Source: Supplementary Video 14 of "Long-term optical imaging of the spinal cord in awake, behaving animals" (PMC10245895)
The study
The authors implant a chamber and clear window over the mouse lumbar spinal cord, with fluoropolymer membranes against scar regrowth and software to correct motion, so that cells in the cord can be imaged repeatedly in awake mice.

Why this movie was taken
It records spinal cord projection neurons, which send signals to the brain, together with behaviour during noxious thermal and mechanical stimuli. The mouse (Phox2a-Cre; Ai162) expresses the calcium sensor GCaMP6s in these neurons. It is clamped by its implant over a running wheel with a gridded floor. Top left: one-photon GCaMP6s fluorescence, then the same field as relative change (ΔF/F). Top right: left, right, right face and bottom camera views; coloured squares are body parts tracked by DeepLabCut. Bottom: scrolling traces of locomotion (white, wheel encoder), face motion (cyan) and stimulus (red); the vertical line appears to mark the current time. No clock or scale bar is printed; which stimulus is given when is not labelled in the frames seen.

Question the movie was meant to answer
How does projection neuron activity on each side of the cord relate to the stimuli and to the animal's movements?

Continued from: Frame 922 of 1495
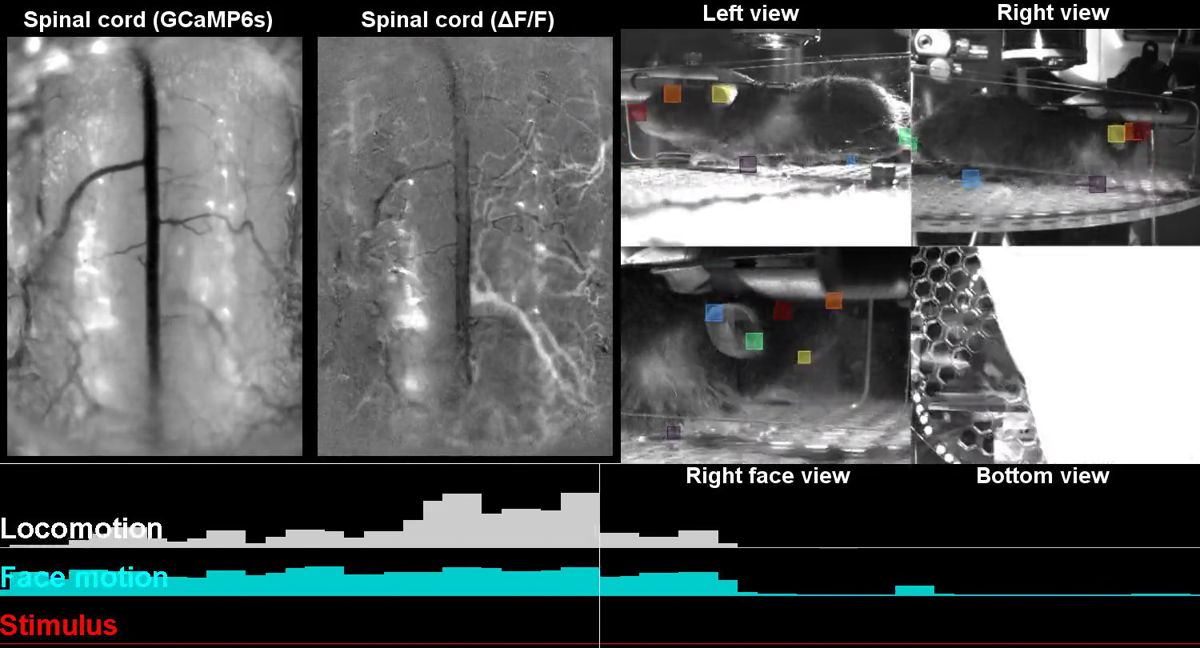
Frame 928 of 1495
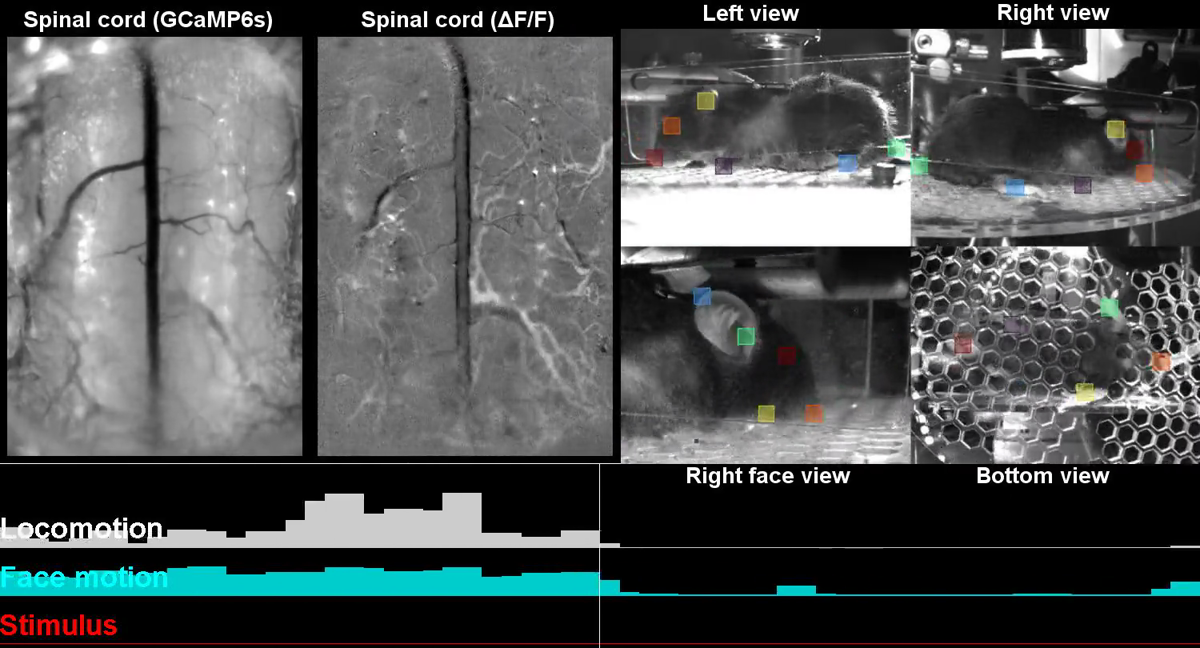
The projection neurons beside the large curved vein fall quiet again, abruptly and while the mouse is still moving. Their row and broad glow are lost from ΔF/F early in the interval and do not return, and raw GCaMP6s dims to scattered points. The sensor reports calcium with a lag, so the cells had probably stopped or sharply reduced firing by then. Moderate stepping and strong face motion continue after the row is lost, then locomotion stops.

The loss coincides with two changes: the fastest running ends, and the bright surface disappears from under the paws. The hindlimb of that side is still stretched backward when the row has already gone, and is drawn in only later, so holding the limb out is not enough. The stretch itself, loading during fast running or a brief contact all still fit. Because a similar surface passed twice before without effect, I do not favour contact over limb movement.

The bushy-veined side stays dominated by vessels, its large branch bright but fading slightly, while the curved vein darkens below baseline. This probably reflects vessels refilling and the cord resettling.

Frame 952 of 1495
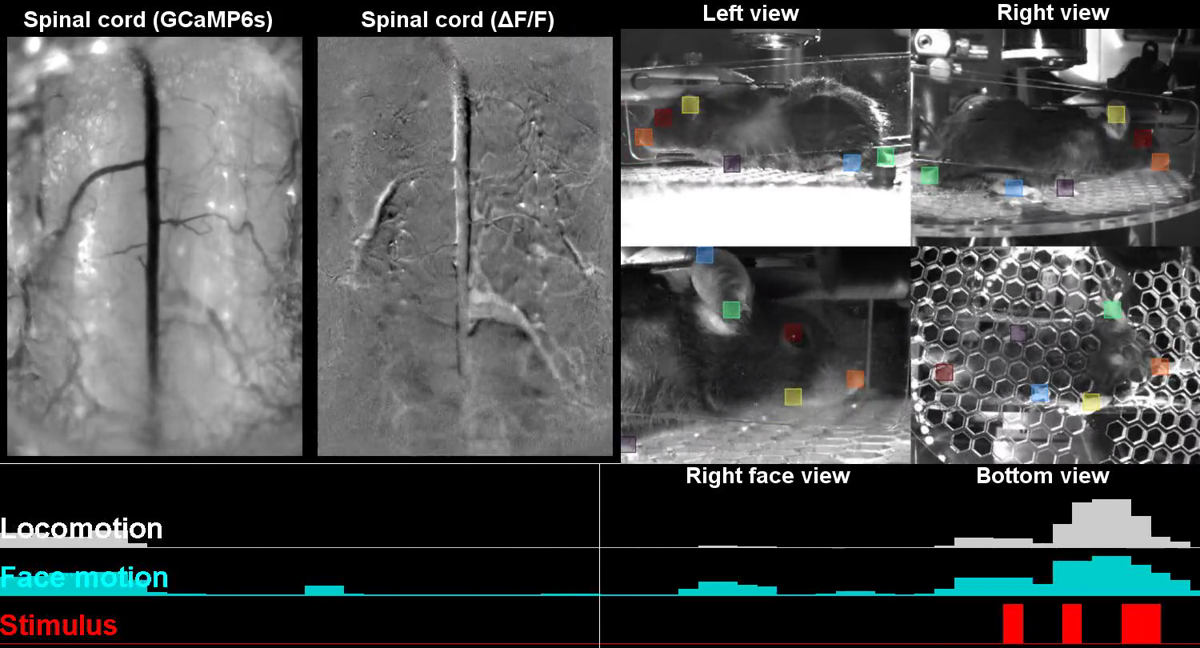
The projection neurons stay quiet on both sides as the mouse comes to rest, so the activity beside the curved vein was a discrete episode with no visible rebound. Locomotion is flat and face motion shows only one small bout, with no logged stimulus. Raw GCaMP6s still shows bright points on that side, but ΔF/F has no matching row or glow, so they are mostly resting fluorescence. This supports quiet rest as a baseline, though it cannot separate contact from limb movement as the cause of the last response.

The vessels keep changing without the neurons. Paired bright and dark edges appear along the midline and curved veins early and persist, as expected if the cord has settled slightly sideways after the posture change. Many finer branches on the bushy-veined side lose their brightness, probably as blood volume recovers after running. The large branch recovers more slowly: it stays pale in the first part of the rest and then regains only some of its dark contrast. That lag fits gradual refilling, although lasting pressure on the cord could also delay it.

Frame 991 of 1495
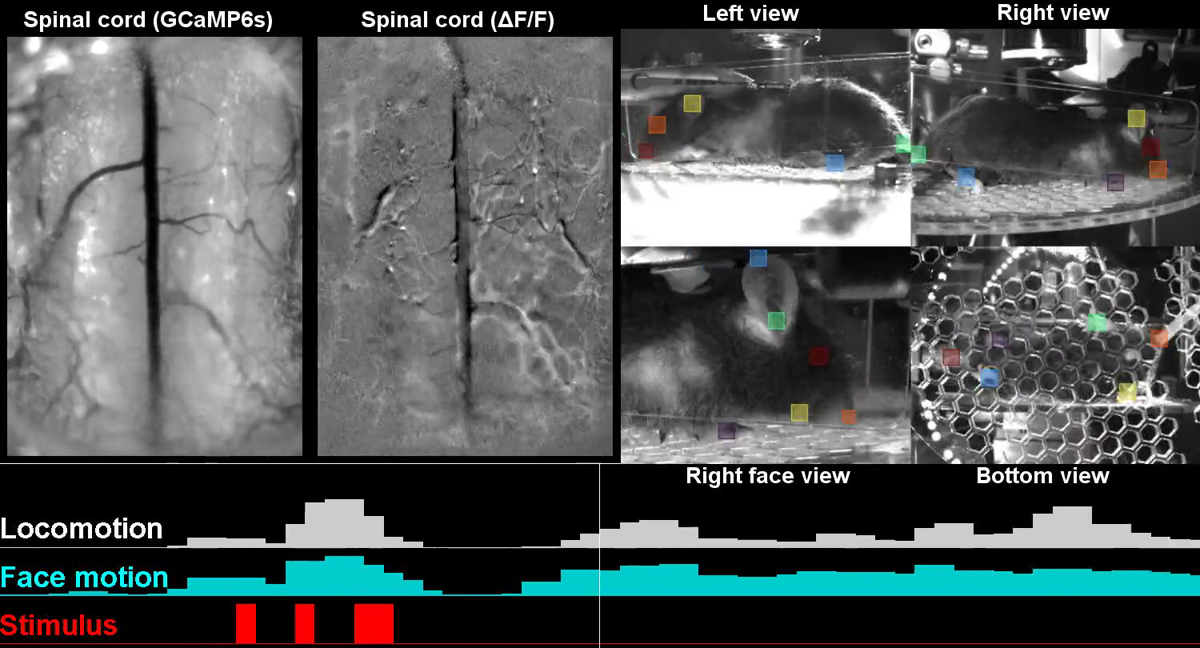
The projection neurons are recruited first on one side, then on both, by a rapid series of three stimuli, and are quiet again within the short rest that follows. They are silent as slight movement begins. The bar marks the bushy-veined side throughout, and that side responds from the first pulse: points and a glow toward one end of the cord appear, and the second pulse makes them much stronger, in raw GCaMP6s too. Slow GCaMP6s could sum calcium across pulses, so separate contributions are uncertain.

The curved-vein side joins only about the third, longer pulse, with a glow toward the same end. By then running has peaked and the hindlimb of that unmarked side is stretched backward, as in the earlier unlogged episode. Limb movement is therefore a good candidate for this late recruitment, alongside crossed circuits and arousal. Ipsilateral drive leads, and the other side follows.

Only scattered points remain at rest. When stepping and face motion resume without a pulse, neither row strongly reactivates. Branches on the bushy-veined side brighten into a vascular mesh instead, probably as blood volume shifts. The large branch had kept darkening during the initial rest, in line with slow refilling.

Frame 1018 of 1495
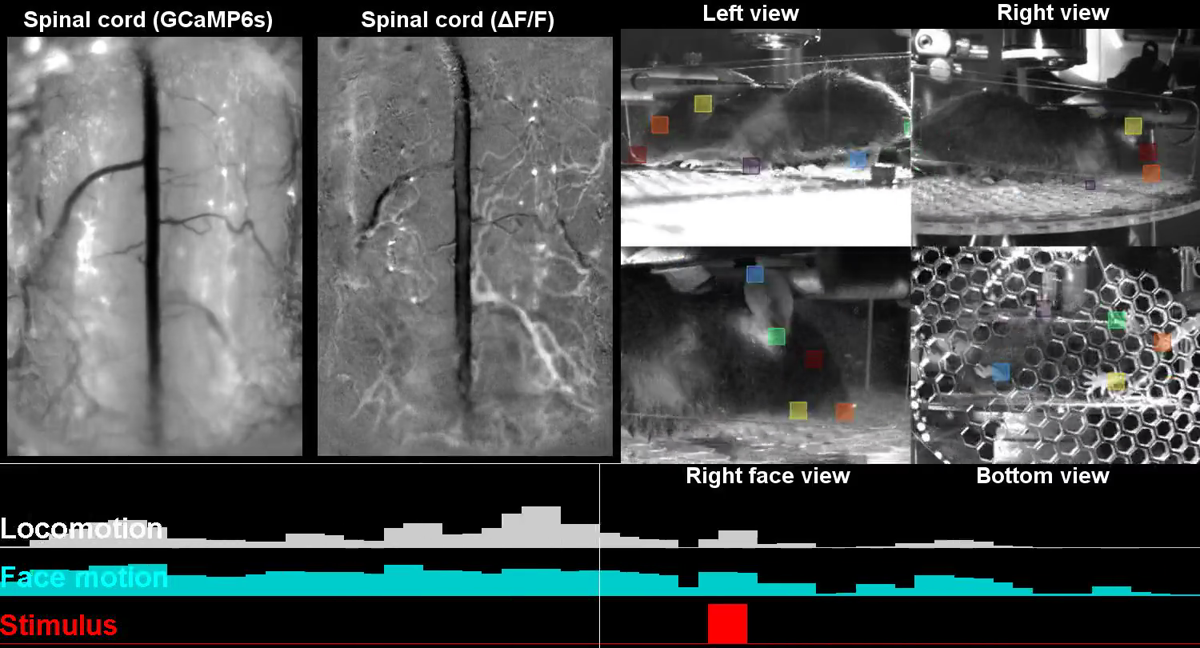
Some projection neurons respond through an unstimulated spell of stepping and strong face motion, though without the broad glow seen with stimuli. Along the bushy-veined row a series of discrete points brightens in ΔF/F and stands out in raw GCaMP6s, twice, as running picks up, is strongest and then eases. A short column beside the curved vein also brightens briefly, though its paired dark specks suggest that displacement contributes. A subset of cells therefore probably receives movement-related or contact input while most remain unrecruited. This qualifies my last note: moderate movement can engage individual cells along the row. Brightened vessels overlap this region, so the size of the response is uncertain.

The vessels change with the gait. The large branch on the bushy-veined side regains dark contrast when stepping slows, then loses it again as the mouse runs faster, and finer branches on the opposite side brighten too. The animal never fully stops, so the branch tracks running speed with a short delay. Changing cord pressure, posture or blood volume could each produce this. The next logged pulse has not yet arrived.

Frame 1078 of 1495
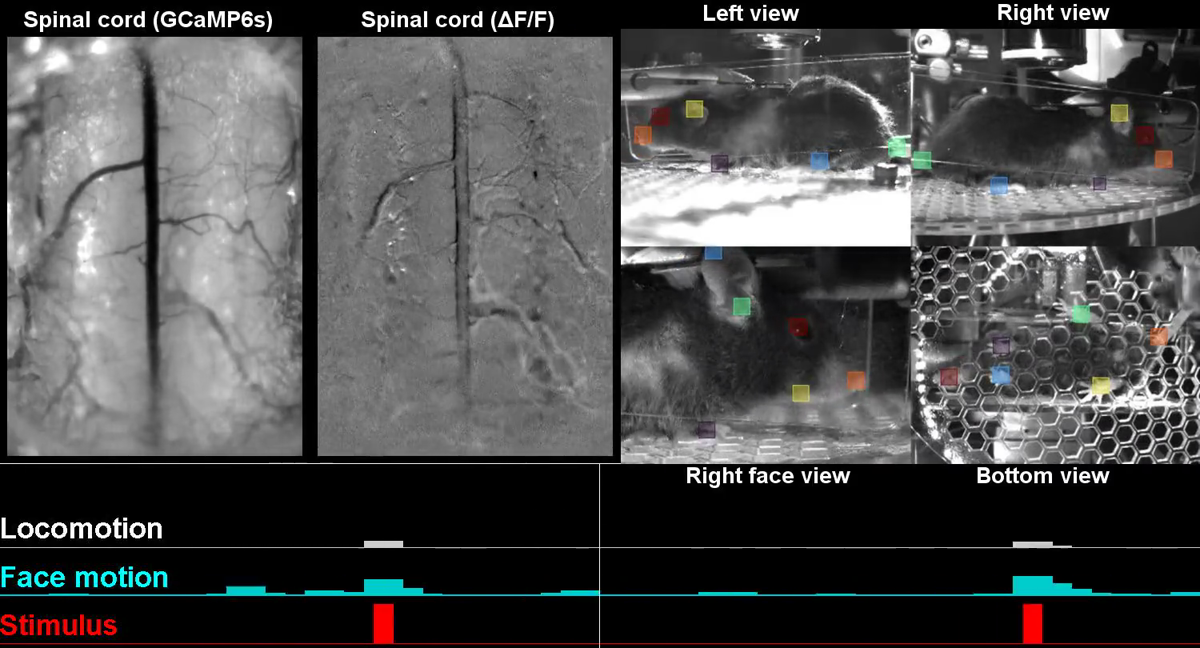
The projection neurons give two very different answers to stimulation. The fifteenth pulse, marked over the curved-vein side, arrives as the mouse is still moving. Points and a faint, brief glow appear beside the curved vein while the bushy-veined side falls, so the balance still favours the marked side, but the response is the weakest so far to a one-sided pulse. Dark specks paired with many points suggest that displacement contributes. The animal then settles and both sides go quiet.

From that rest, the brief sixteenth pulse, marked over the bushy-veined side, evokes a vivid row and glow toward one end of that dorsal horn, in raw GCaMP6s too. The opposite side shows only a few points. Locomotion barely rises, so this is strong evidence for ipsilateral sensory drive. The glow loses half its strength within about three frames and is gone by the end, so the calcium load was again transient.

Stimulus type, strength or skin site could explain the weak first response; movement-related gating of sensory input is also possible, but a guess. The large branch darkens substantially with rest, supporting a link to movement through blood volume or cord pressure.

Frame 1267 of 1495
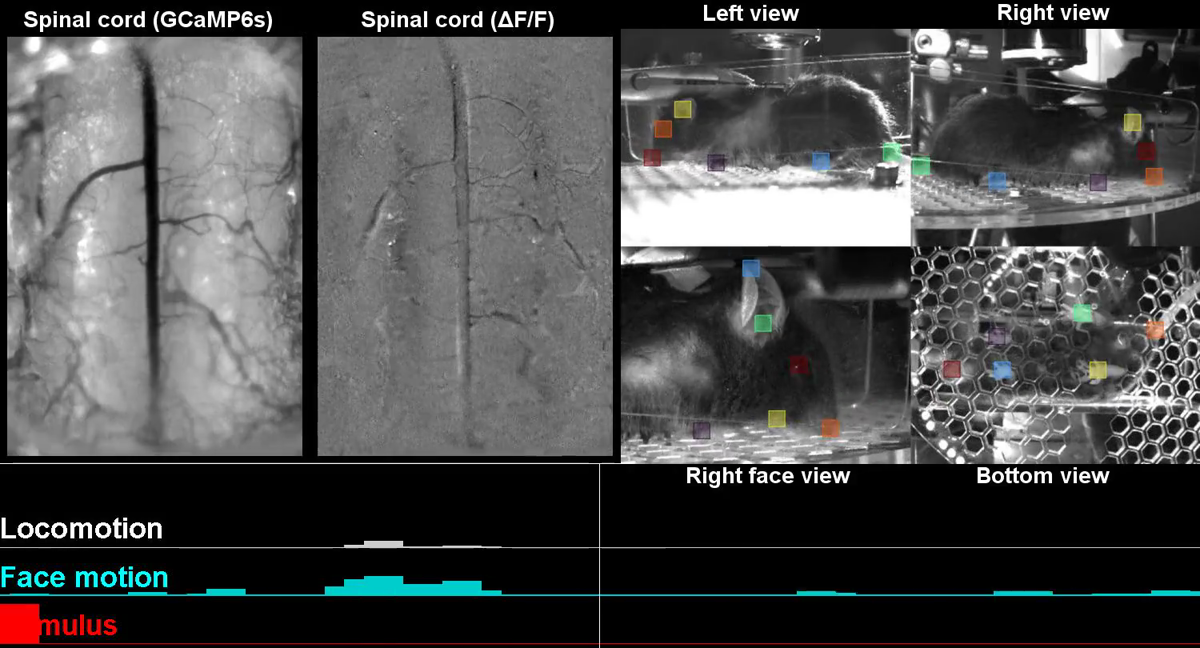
The projection neurons answer three more one-sided stimuli on the marked side but hardly respond to a long one. The seventeenth pulse, over the curved-vein side, gives the strongest response yet there: the whole row and a broad glow saturate ΔF/F while the other side stays flat and wheel movement is slight. As the glow fades, a compact group in mid-row drops well below its pre-pulse level, in raw GCaMP6s too, and stays there. The cord barely shifts and neighbouring detail stays sharp, so loss of tonic firing after the burst is the best reading, as after the sixth pulse. Local inhibition or an intrinsic after-effect could cause it.

The eighteenth pulse, over the bushy-veined side, lights that side and also restores most of the silenced group, as the seventh had done. Crossed excitation or the accompanying movement could reset these cells. The nineteenth, over the curved-vein side, briefly drives that row again. A small movement bout later brightens points on both sides.

The much longer twentieth stimulus, marked over both halves, evokes almost nothing at its start or later, only sparse points beside the curved vein. This suggests weak or ineffective drive rather than fading of an early response. A movement bout follows its end, yet both sides remain quiet.

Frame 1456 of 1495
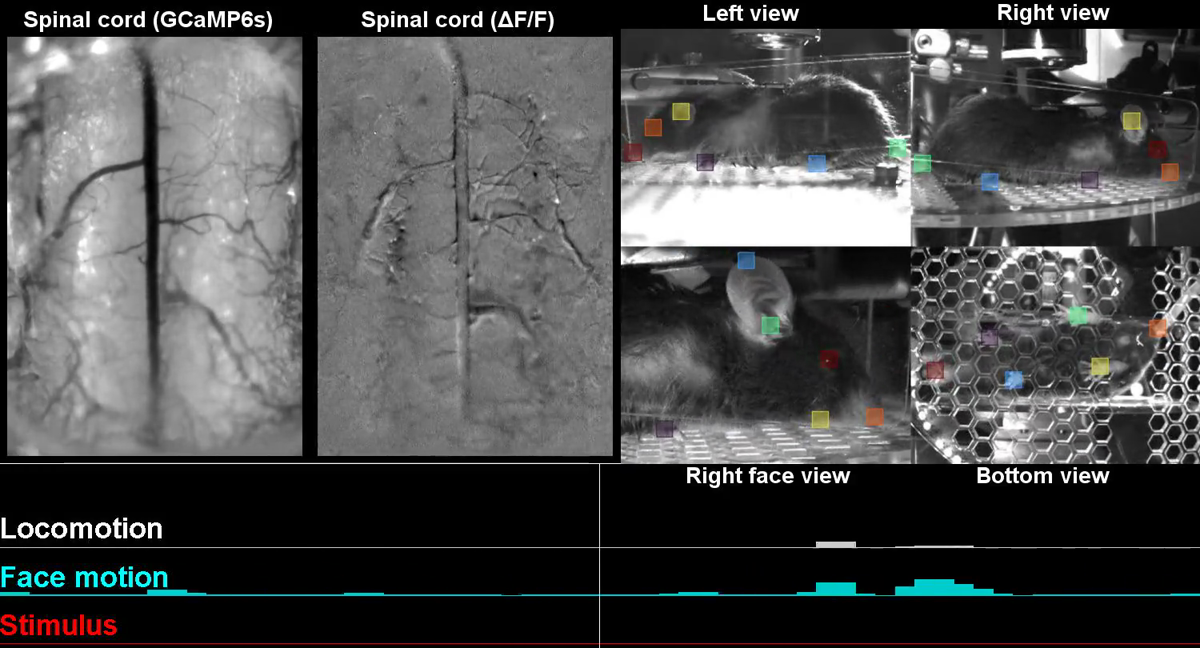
The projection neurons stay largely quiet through a long unstimulated spell, even though the mouse is not still, apart from one modest episode. The animal raises and lowers its head, shows repeated face-motion bouts and makes brief, slight wheel movements, probably exploratory or grooming-like. During the busiest bout and just after it, a short column of points and elongated processes on the bushy-veined side brightens, clearly in raw GCaMP6s as well, and a few points beside the curved vein rise briefly. The mouse then appears hunched with its forepaws off the grid, so weight on the hindpaws or grooming contact could be the input, though this is a guess. No broad glow develops, so mild self-generated movement recruits a small subset and remains a weak drive compared with the strongest stimulus responses. There is no visible late aftereffect of the last long stimulus.

The vessels respond too. The large branch on the bushy-veined side brightens broadly during that bout, then gives way to sharp bright and dark edges that persist, and look stronger, at rest. Probably the cord has settled in a slightly different position. Dark specks with bright partners also line the curved vein while the mouse is still, so displacement can mimic a small loss of firing there.

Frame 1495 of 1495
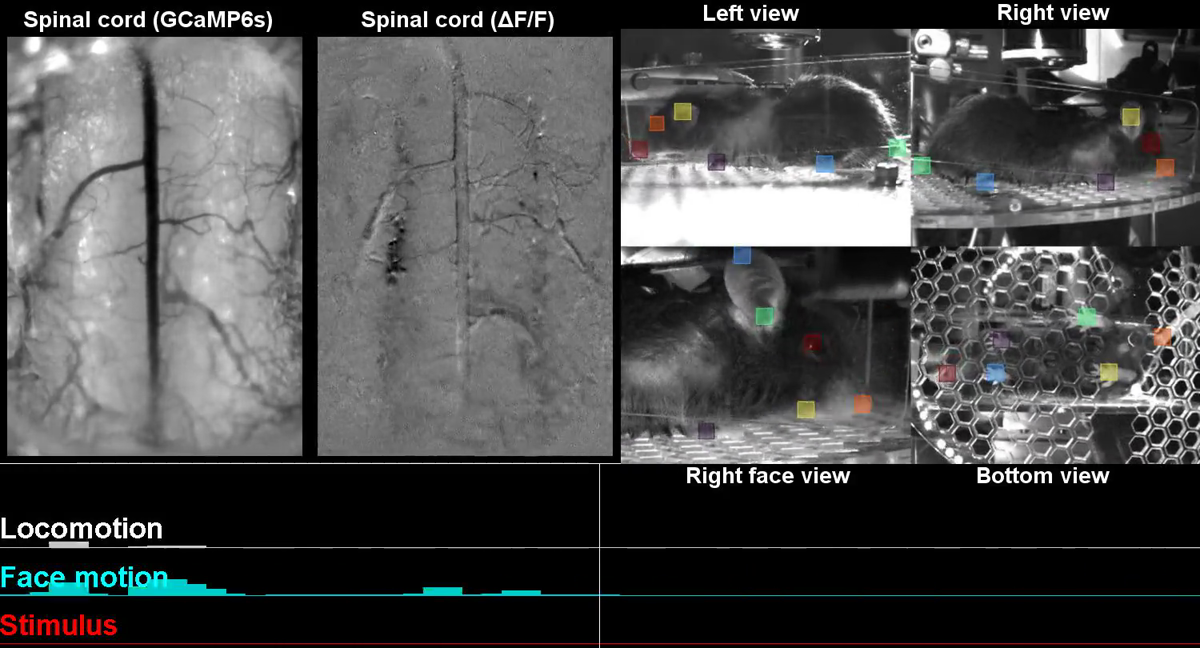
Some projection neurons beside the large curved vein lose baseline calcium after a small spontaneous movement. As the wheel moves slightly, this row and a faint patch nearby briefly brighten in ΔF/F and in raw GCaMP6s, with a few points following on the bushy-veined side, so weak movement-related input is likely. Within a few frames a compact group falls below baseline and stays there to the end, through further head movements and into rest.

Raw GCaMP6s in this group drops by about three percent from its level before the movement, the cord hardly shifts, and the dark points mostly lack bright partners. It is the same group that darkened after the sixth and seventeenth pulses and in the first quiet spell. Reduced tonic firing is therefore the likeliest explanation, triggered here by a small burst rather than a strong stimulus; whether local inhibition, descending control or the cells' own after-effects silence them cannot be told.

Neither side develops a broad glow, and no stimulus is logged. Across the movie, strong recruitment is usually tied to stimulation and follows the marked side, whereas movement alone has weaker, less consistent effects.

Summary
Phox2a-lineage projection neurons carry signals from the lumbar dorsal horn to the brain. Nociceptors excite local circuits mainly on their own side; firing admits calcium, which GCaMP6s reports with slow decay. Before stimulation both sides were mostly quiet, though one group beside the curved vein dimmed at rest and switched on with a weak facial bout (near 79). Twenty stimuli were then logged. A bar marked one side for eighteen of them, mostly alternating, and both sides for the two long ones. Each one-sided pulse, or rapid series, lit a longitudinal row, usually with a broad glow, more on the marked side. The strongest were the fourth (496), fifth (574), sixth (622) and seventeenth (1102); the fifteenth was weak (1024). Most lost half their size within three to nine frames. The two long, both-sided stimuli gave little (772, 1216–1238). Unlogged episodes occurred, mainly beside the curved vein (346, 403, 523, 568, 922). After the sixth and seventeenth pulses, and at the end, a compact group there fell below baseline.

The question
Largely answered for side, less so for movement. In all 16 one-sided epochs (counting the rapid series as one), the peak response was larger on the marked side. The other side often joined weakly, and strongly in the rapid series (979). Response size did not follow running: the seventeenth pulse gave the largest response beside the curved vein with slight wheel movement, while the fifteenth, during more movement, gave little. Movement alone engaged scattered points (1006–1018, 1366) or, at times, the curved-vein row (523, 922), but steady stepping did not sustain activity. Small movements accompany nearly every pulse, so sensory drive and the animal's reaction still overlap. Stimulus type and strength are not identified, so thermal and mechanical responses cannot be compared.

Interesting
1. The curved-vein row activated without a logged pulse as running developed (523, 922), and as the unmarked side in the rapid series (979). In these three cases the hindlimb of that side was stretched backward. Limb extension, loading or sensitisation may drive it; by 925 the limb was still extended but the row was quiet. A bright surface also passed at 403 and 922, but passes near 658, 859 and 1120 evoked nothing. In anaesthetised mice, pinching the paw activates lamina I projection neurons but brushing does not (PMC8374708), so gentle contact seems an unlikely sole cause. The activity is fairly certain, its cause is not. Test with high-speed limb tracking, contact sensors and paw anaesthesia.

2. One compact group beside the curved vein switched between raised and lowered resting calcium. It dropped after strong same-side responses (by 634, 1111) or a brief movement (1474), stayed low for tens of frames, and was restored when the opposite side was stimulated (688, 1156). Raw fluorescence fell without a matching shift or blur, so lost tonic firing is likely; inhibition or intrinsic after-effects could cause it. Confidence is moderate. Test with electrical recording or a calcium-independent fluorophore, then by blocking local inhibition.

3. The large branch on the bushy-veined side lost nearly all its dark contrast at the peak of running (559), followed running speed with a short lag (997, 1015) and recovered gradually at rest (937–970). Movement probably lowers its blood volume, or cord pressure squeezes it; in mouse cortex, voluntary locomotion also lowers the haemodynamic signal in large veins (PMC11931294). The change is clear, the mechanism uncertain. Test with a plasma dye, vessel-diameter measurements and axial cord tracking.

